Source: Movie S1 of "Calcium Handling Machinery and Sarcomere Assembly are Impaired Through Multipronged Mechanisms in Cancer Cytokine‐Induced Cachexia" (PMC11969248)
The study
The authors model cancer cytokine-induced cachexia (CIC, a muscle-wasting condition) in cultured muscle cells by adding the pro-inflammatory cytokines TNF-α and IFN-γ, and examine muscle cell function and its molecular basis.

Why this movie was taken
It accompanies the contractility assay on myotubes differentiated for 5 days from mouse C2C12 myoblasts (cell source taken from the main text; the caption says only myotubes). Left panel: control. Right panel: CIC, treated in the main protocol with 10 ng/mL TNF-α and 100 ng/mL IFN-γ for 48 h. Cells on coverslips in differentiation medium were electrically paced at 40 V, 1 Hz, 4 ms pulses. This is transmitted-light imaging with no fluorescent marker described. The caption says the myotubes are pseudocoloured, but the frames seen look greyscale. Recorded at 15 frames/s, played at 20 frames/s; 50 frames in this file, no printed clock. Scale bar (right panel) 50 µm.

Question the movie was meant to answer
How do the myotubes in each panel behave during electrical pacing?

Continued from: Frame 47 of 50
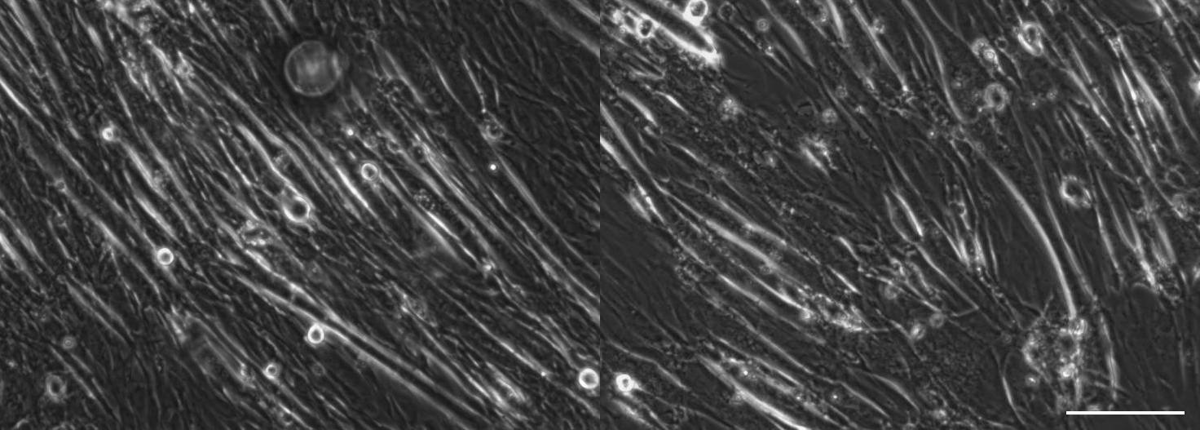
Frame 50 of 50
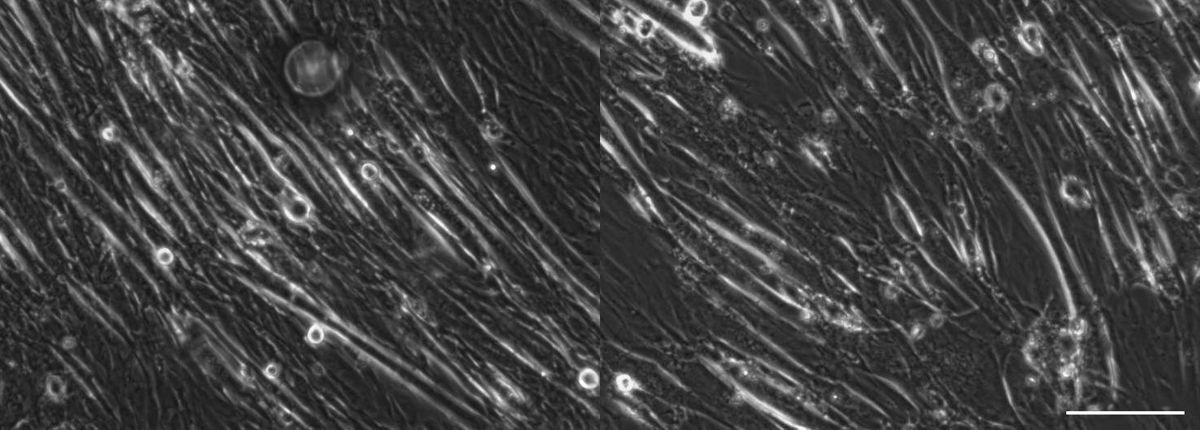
The control myotubes rest through frame 49 and begin a further twitch in the last frame. At frame 50 the thick myotube and its neighbours shift by about 0.1 µm in the same direction as in earlier twitches, roughly a sixth of full displacement, and the small rounded cell starts to be pulled back. This matches the faint onset at frame 12, three cycles earlier, so the rhythm holds at about 12.7 frames. Its steadiness fits fibres answering external pulses, each drawing on a refilled calcium store; the recording ends before this shortening can peak.

The CIC myotubes finish without a resolvable twitch. The parallel fibres keep their length to within about 0.1 µm and do not tug on their debris-laden ends. Elongated myotubes thus persist without visible contraction while control fibres keep responding, which fits impaired contractility. Whether excitation, calcium release, sarcomere assembly or force transmission fails would need calcium imaging and sarcomere staining, across more fields.

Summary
Paced myotubes contract when sarcolemmal depolarisation triggers calcium release, letting myosin pull actin, and relax as SERCA returns calcium to the reticulum. Here control fibres do this rhythmically. The recording opens with one twitch already relaxing (frames 1–7), shows three complete twitches peaking at frames 13, 26 and 38–39, and ends as another begins at frame 50. Responding fibres shift by about 0.3–0.6 µm along their length, reach full shortening within one or two frames, relax by half in roughly 0.13–0.2 s, and recover fully before the next contraction, with no loss of amplitude.

The granular cluster and the rounded cell on the thick myotube go out and back with each twitch. A small rounded cell slid about 1.6 µm after the first complete twitch, then was pulled back 1–1.5 µm and returned at each later one.

CIC myotubes kept their length and curvature throughout; only a loose body beside a bare area drifted.

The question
The movie answers it for these two fields. Control myotubes contract repeatedly and regularly, the same fibres each time, whereas CIC myotubes show no rhythmic shortening above about 0.1 µm, whatever phase or nearby pacing interval is considered. This fits impaired contractility.

The limits are small control movements, no stimulus marker and one field per condition. The rhythm, about 12.7 frames, is 0.84 s at the stated frame rate and would equal 1 Hz only if the camera ran near 12.7 frames per second. In other work, C2C12 contractions follow 1 Hz pulses one for one, and a few day-5 myotubes also contract spontaneously (PMC3534077), so pacing is the likely but not proven driver. Weak or isometric CIC force could be missed, and the movie cannot locate the defect.

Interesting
First, control contraction is patchy but repeatable: about an eighth of the field moves more than 0.1 µm in every twitch, and the thick myotube relaxes faster than fibres higher in the bundle. Neighbours may differ in sarcomere maturity, calcium reuptake or adhesion. I am confident in the pattern, less in its cause. Calcium imaging during pacing, then α-actinin staining of the same fibres, would test it.

Second, many CIC myotubes remain elongated yet show no twitch, so contractile function may fail before shape is lost. Confidence is good for the stillness, low for the order of events. In other work, TNF-α with interferons lowers myosin heavy chain IIa protein in C2C12 myotubes (PMC3877628), one possible route. Following the same fibres through cytokine exposure, with calcium imaging and caffeine to bypass the voltage sensor, would separate failed excitation or release from failed sarcomeres.

Third, the small control cell changed its resting place after one twitch and then moved elastically with later ones. It may have lost one attachment and gained another. Confidence is moderate for the motion, low for the cause. Labelling adhesions or the cell's membrane during pacing would show what holds it.

